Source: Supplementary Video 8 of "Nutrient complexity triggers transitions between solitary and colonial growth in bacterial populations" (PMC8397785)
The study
The authors grow the aquatic bacterium Caulobacter crescentus on either xylan (a plant polysaccharide that must be broken down by enzymes before uptake) or its monosaccharide, xylose. They follow single cells by time-lapse microscopy in microfluidic chambers to test whether nutrient complexity affects how cells grow and behave. Division in this species gives a sessile stalked cell and a motile, flagellated swarmer cell.

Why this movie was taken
It is the mixed-nutrient condition, with wild-type strain CB15 fed both 0.05% xylan and 0.05% xylose throughout (label "Xylan + Xylose"), to help separate nutritional from physical effects of xylan. Single panel: one representative chamber (60 × 60 × 0.56 µm) in which cells grow as a monolayer, at 30 °C. Cells are magenta on black; this is probably constitutive mKate2, false coloured as in the figures, and marks cell bodies only. One image every 8 min; printed clock 0 h to 17 h. Scale bar 5 µm.

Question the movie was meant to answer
When both carbon sources are present, how do cell number, position and spacing change over time?

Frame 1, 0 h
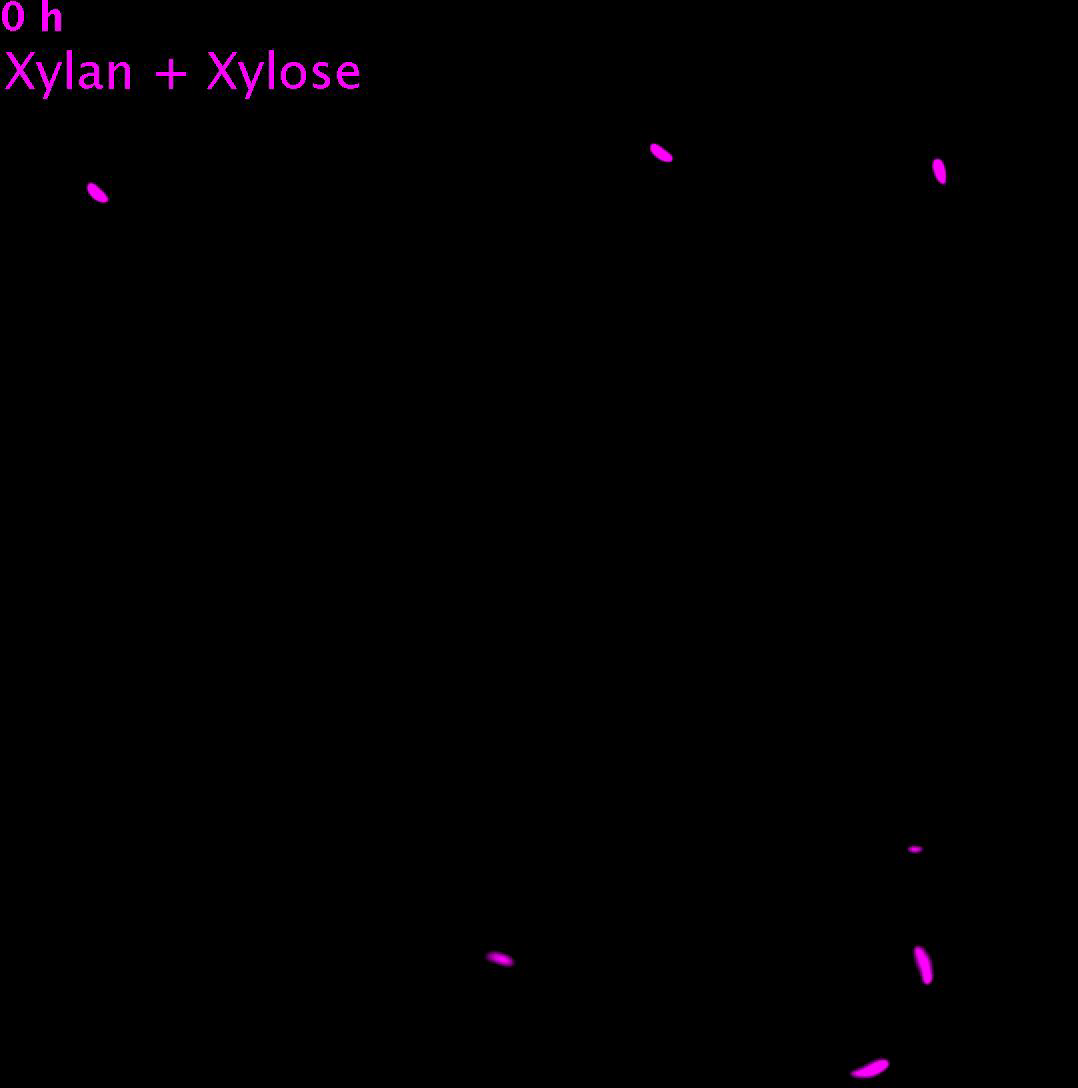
Caulobacter crescentus divides asymmetrically. A stalked mother, able to stick by its polar holdfast, keeps budding off flagellated swarmers, which can swim away before they shed the flagellum, grow a stalk and begin dividing themselves. The spacing of a population therefore depends on both growth and the choice newborns make between staying and leaving. Xylose can be imported directly and catabolised, whereas xylan must first be cut by xylanases outside the cytoplasm, and the released sugars can diffuse to neighbours. That could make crowding beneficial on xylan, while on free xylose neighbours are mainly competitors. With both supplied, cells need not rely on xylan breakdown, yet the polymer is still physically present. If xylan merely glued cells together or hindered swimming, they should still cluster; if nutrition sets spacing, free xylose should favour dispersal.

At the start the chamber is sparsely seeded: about six clear cells and one small, dim body, mostly many cell lengths apart, with no microcolony yet. The cell bodies, probably marked by mKate2, are short or curved rods, and the longer ones low in the chamber may be further through their cycle. Stalks, holdfasts and flagella are unlabelled, so one frame cannot tell attached cells from swarmers.

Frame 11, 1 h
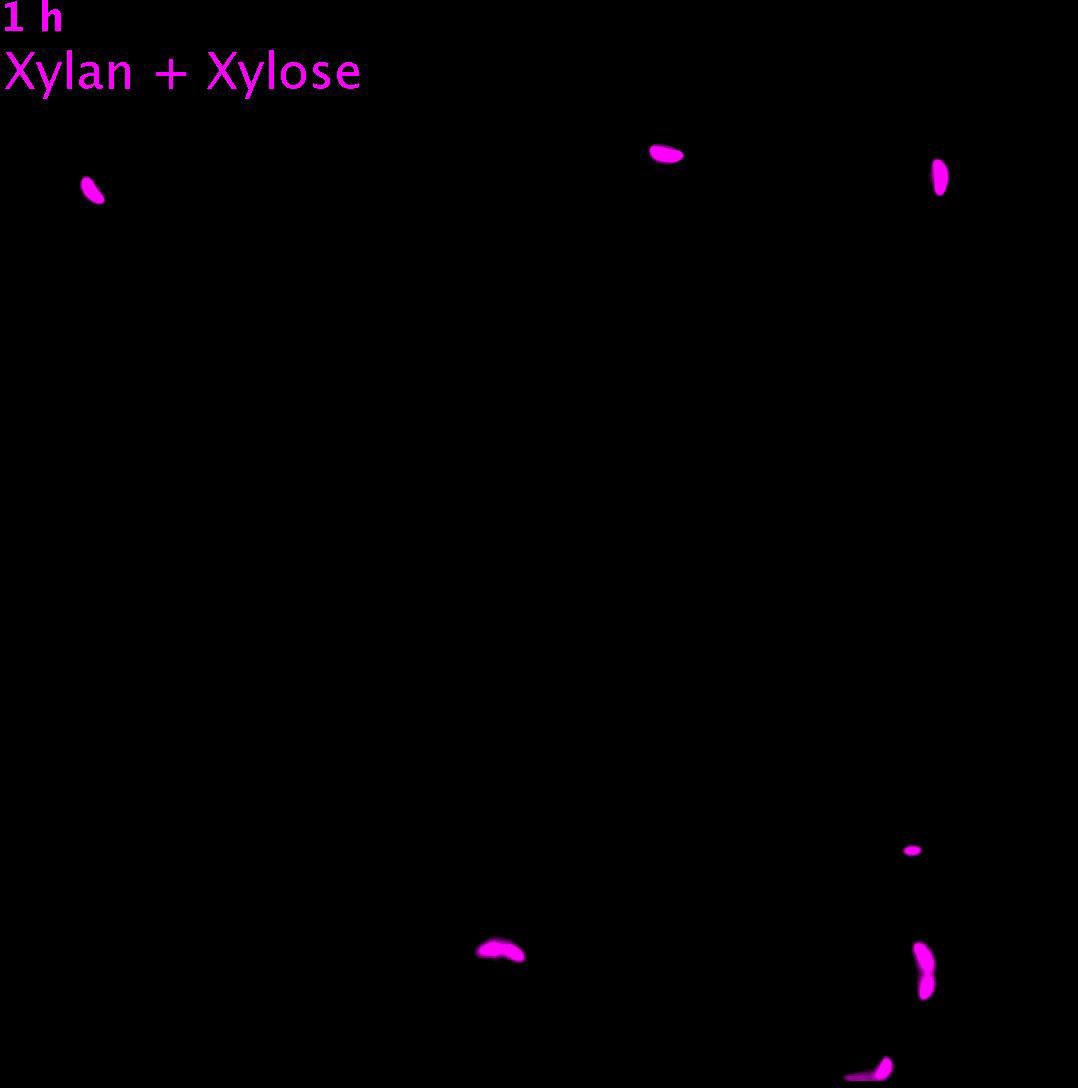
The cells have adapted to the medium and are growing: all six elongate, and the most advanced is nearing division. Once the early brightening is past, the long cell low in the chamber still lengthens by about a third, from roughly 3.3 to 4.2 µm, and pinches to a waist late in the interval. In *Caulobacter*, an FtsZ ring directs such constriction while the wall is remodelled inward. The cell to its left lengthens by a similar fraction and becomes bent, perhaps with an early waist. The three upper cells gain only about 10-20%, so the founders start at different points of the cycle. The bottom-edge cell now has two parts at an angle, the outer one thinning, which could mean division or one end leaving focus.

Several cells, including two of the upper three, keep one pole nearly fixed while the other advances, as expected if a holdfast anchors that pole, though the shallow chamber could also restrain them. The tiny body barely changes, so it may be debris or a non-growing cell. No daughter has clearly separated or left, so spacing is still set by seeding.

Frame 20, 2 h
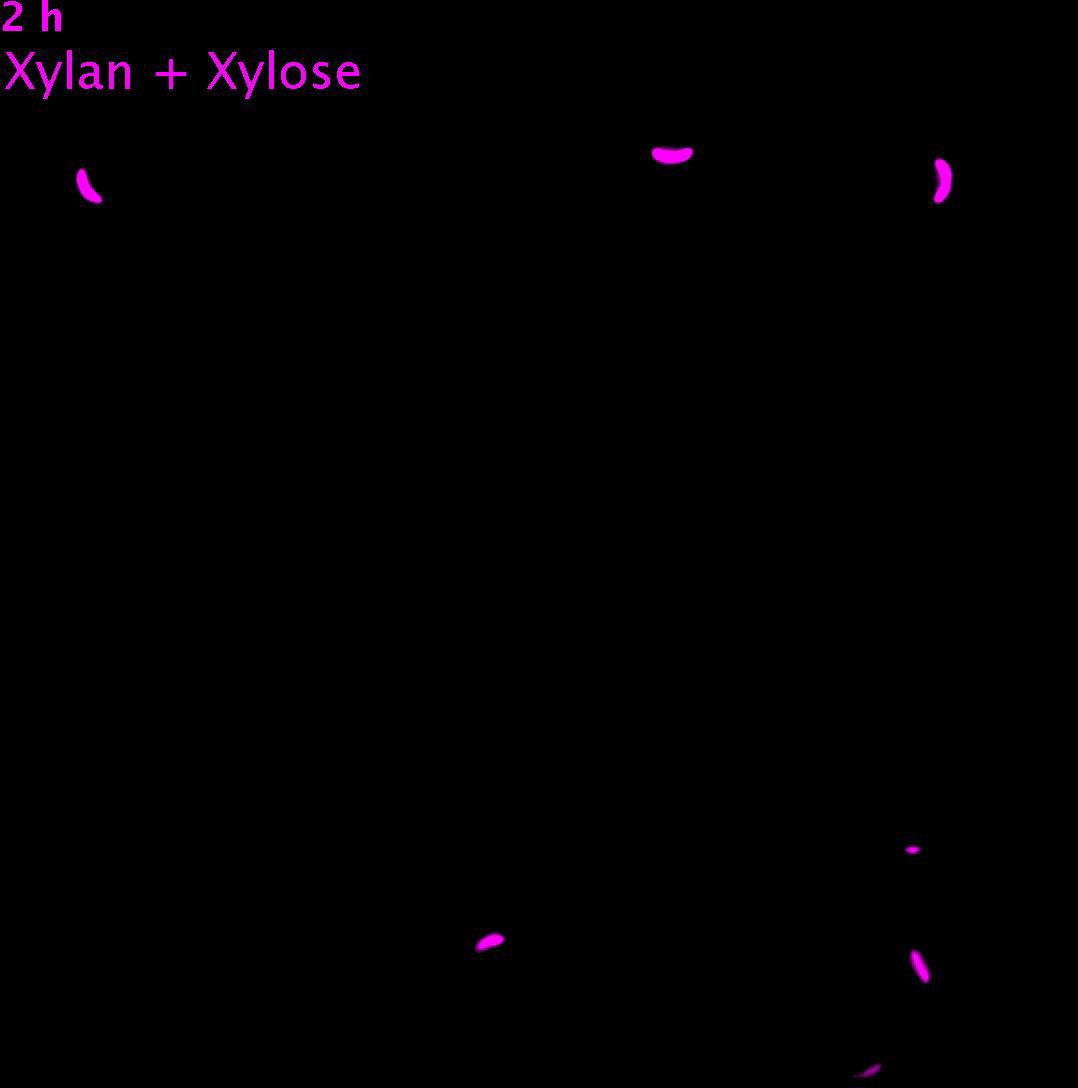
The first daughters are being born and leaving straight away, so reproduction has not yet added residents to the chamber. The constricted cell low in the chamber loses one half at the start of the interval, and its waisted neighbour to the left follows about one frame later. In each case one daughter stays near the mother's place while the sister vanishes within about 8 min and appears nowhere else in the chamber. The simplest reading is a holdfast-anchored stalked cell releasing a swarmer, though flow could have helped carry it off. The bottom-edge cell also goes from two parts to one, so it too may have divided, but its dimness leaves this uncertain.

The upper three cells keep elongating and become crescents; in *Caulobacter*, crescentin along the inner curve produces this bend. None has split.

The count therefore stays at six plus the tiny body. At this low density, xylan clearly does not glue sisters together, as expected if free xylose favours dispersal.

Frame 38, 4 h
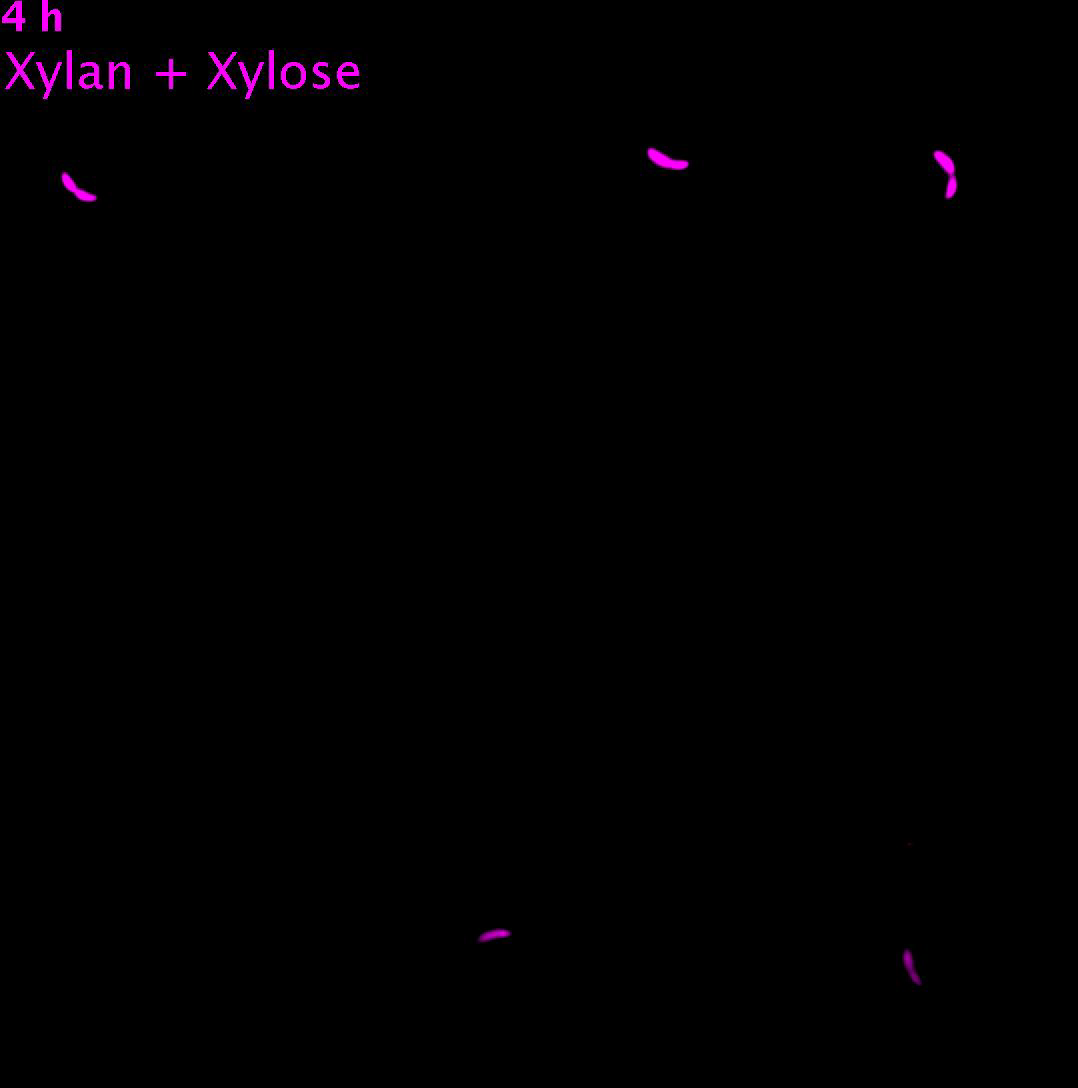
All five clearly visible cells have now divided, but their offspring have left, so the population reproduces without filling the chamber. The upper-middle and upper-right cells lose about half their length in their first divisions. The two lower cells complete a second round, each again leaving one daughter in place, which strengthens the reading of anchored mothers repeatedly shedding swarmers.

The upper-right resident starts regrowing as soon as its sister is gone and is deeply constricted again within roughly 1.5 h. This fits a stalked daughter, which in *Caulobacter* can begin replicating DNA at once, whereas a swarmer must differentiate first.

The upper-left pair separates more slowly. The sisters stay hinged at the waist for about 40 min, then within one 8-min step the outer one comes free and stands just clear of its partner. It holds that place for about 24 min before it leaves. The remaining cell already has a waist. Delayed release is therefore possible, but did not seed a cluster.

The tiny body and bottom-edge cell fade from view, and the lower cells dim while upper ones stay bright, so uneven focus may explain this better than cell loss.

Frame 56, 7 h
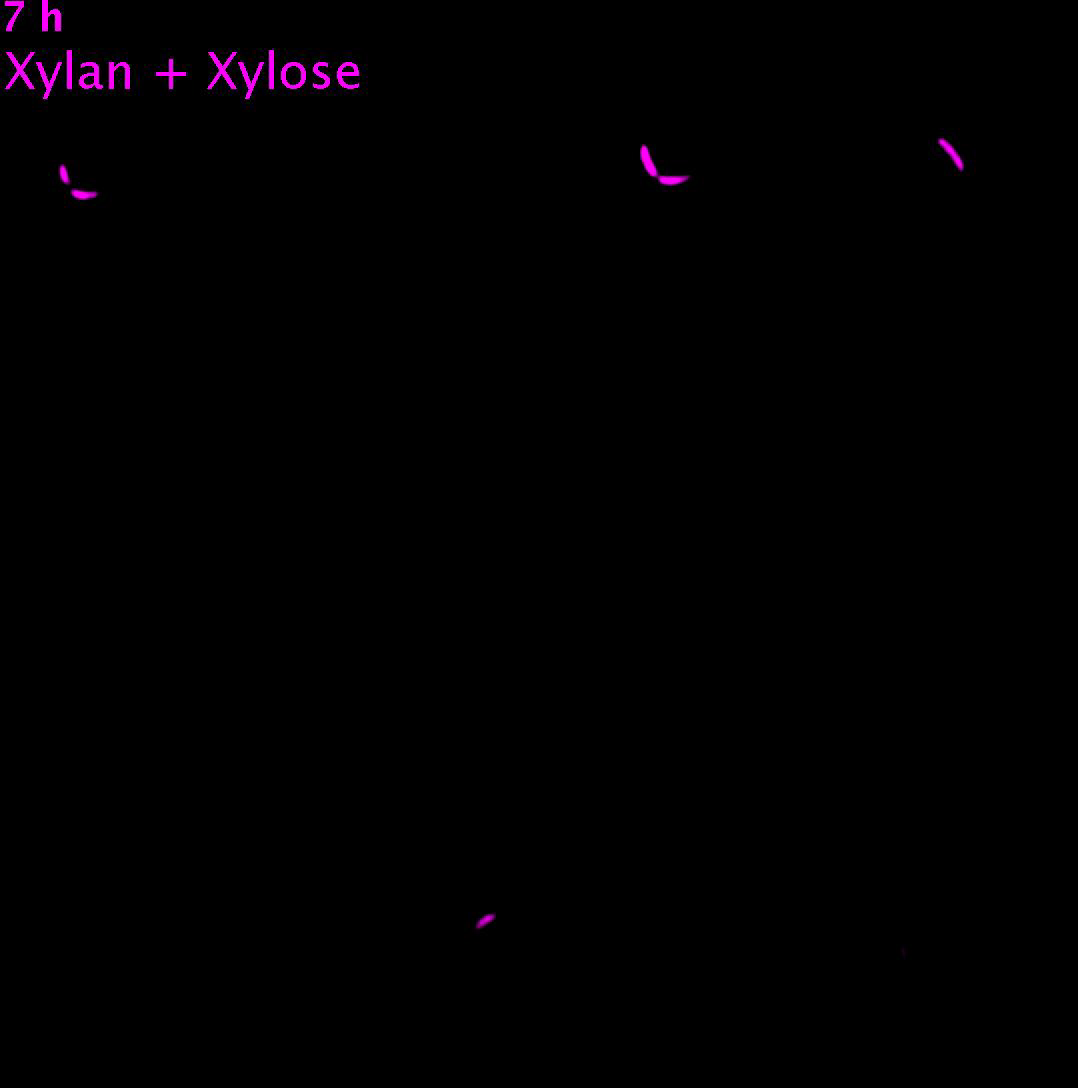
The anchored mothers have settled into repeated rounds of growth, division and release, and the chamber still gains no lasting residents. All four clearest lineages shed at least one daughter. In the upper-right cell, successive losses come about 1.5 h apart, and each time the same end stays while the opposite end departs. That fits division from a holdfast-bearing stalked pole, with the flagellated pole leaving.

Release is sometimes delayed. The upper-middle daughter, smaller than its mother, swings alongside before vanishing, and the lower-middle sisters stay close for at least 20 min before one goes. Swarmers may need time to break the last envelope link or start swimming. The upper-middle cell is already constricted again, and the upper-left pair has hinged apart but is still together.

The bottom-edge cell briefly reappears and fades again, so its earlier disappearance was not cell loss; the lower-right cell's fading is probably focus too. No swarmer visibly settles elsewhere. Dispersal therefore still offsets growth, despite xylan being present.

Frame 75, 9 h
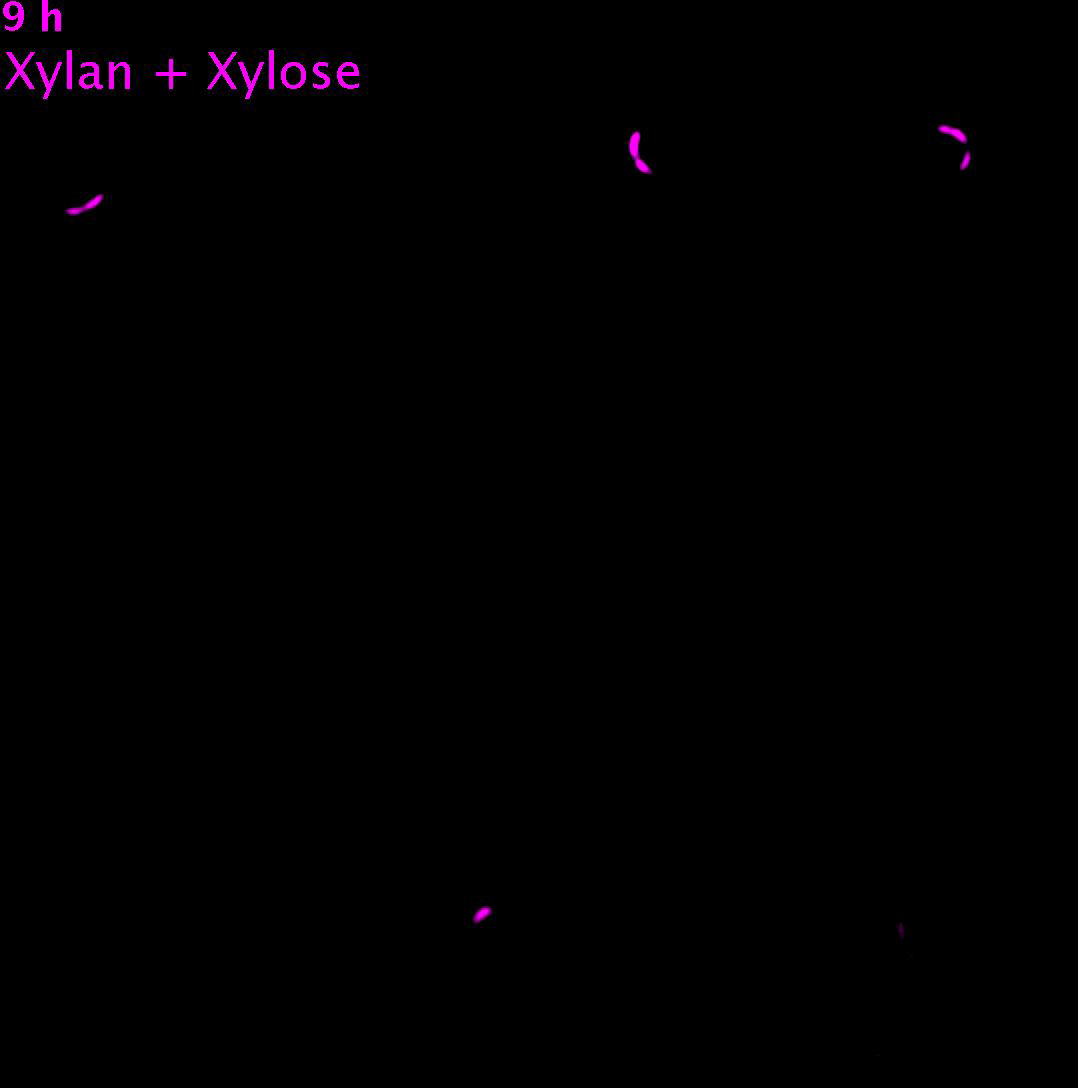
Every clearly visible lineage keeps the same rhythm, so the chamber is working as a source of swarmers rather than a growing colony. The upper-left and upper-middle pairs that were still together both lose a sister within about 16 min, confirming that delayed release was only temporary. In the same step that the upper-middle sister goes, a small cell appears alone well above the lower-right mother for just that frame, as expected of a swarmer in transit. Each remaining upper cell lengthens, divides and loses another daughter, and both are constricting again. The lower-middle cell also sheds two, and the upper-right cell sheds one and now has a second swung to an angle.

In the upper-left lineage the daughter on the same side stays both times, further evidence for inheritance of one holdfast pole. The departing upper-right daughter looks smaller than its mother, as expected of a swarmer, though focus may shorten it. Successive releases come about 60 to 100 min apart, shorter than most of the gaps after the first divisions, which suggests ample usable sugar, probably xylose, despite few neighbours.

The lower-right cell flickers in and out dimly, so it has not been lost. No daughter visibly settles, and spacing is unchanged.

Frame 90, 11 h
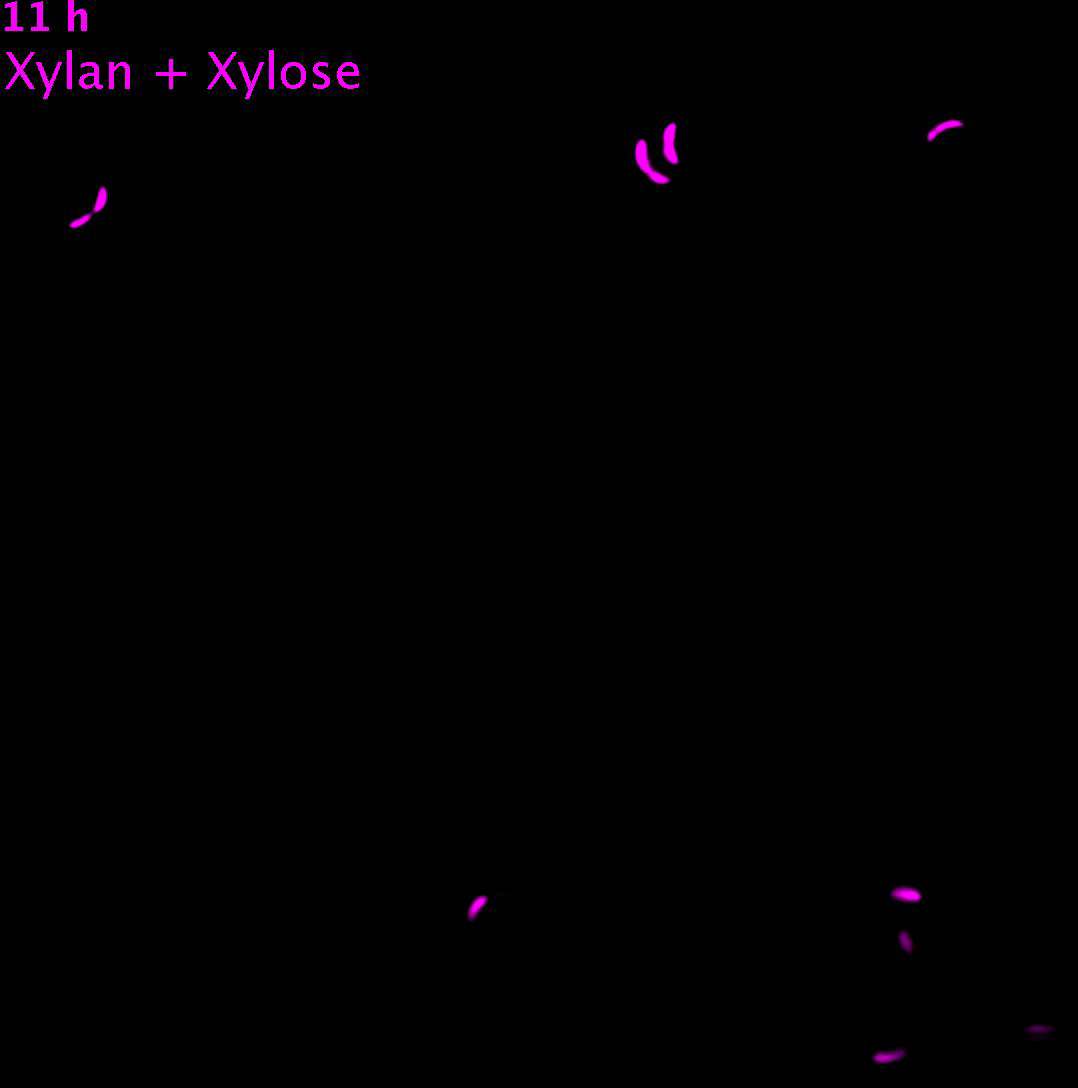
The chamber still mainly sheds swarmers, but one daughter has now stayed and grown beside its mother. The upper-middle cell divides early in the interval. Within one 8-min step its smaller sister, by the simplest reading, swings from the mother's tip to lie alongside, though an exchange with an arriving cell is possible. The body there remains for over an hour, nearly reaching the size of a dividing cell while the mother constricts again. This outlasts earlier delayed releases, so it has probably shed its flagellum and attached; holdfast contact or trapping could each explain it.

Elsewhere release continues. The upper-left cell loses a sister and is deeply constricted again, the upper-right cell loses two, and the lower-middle cell loses one at the end. Early on, a second full-sized body lies beside the lower-middle mother for about 24 min and leaves, although that mother was short and had just divided. It was probably an arriving swimmer, or its last sister brought back into focus. In the frame when it appears, two other cells lie far from any mother, and a further one is seen alone about half an hour later; each is gone in the next frame, as expected of swimmers passing through.

The lower-right bodies brighten together, so focus accounts for part of the apparent gain. The lower-right cell nevertheless lengthens and probably divides, its upper half swinging sideways, and the bottom-edge cell seems to shorten by division. Local retention is therefore possible, but one pair is not yet a colony.

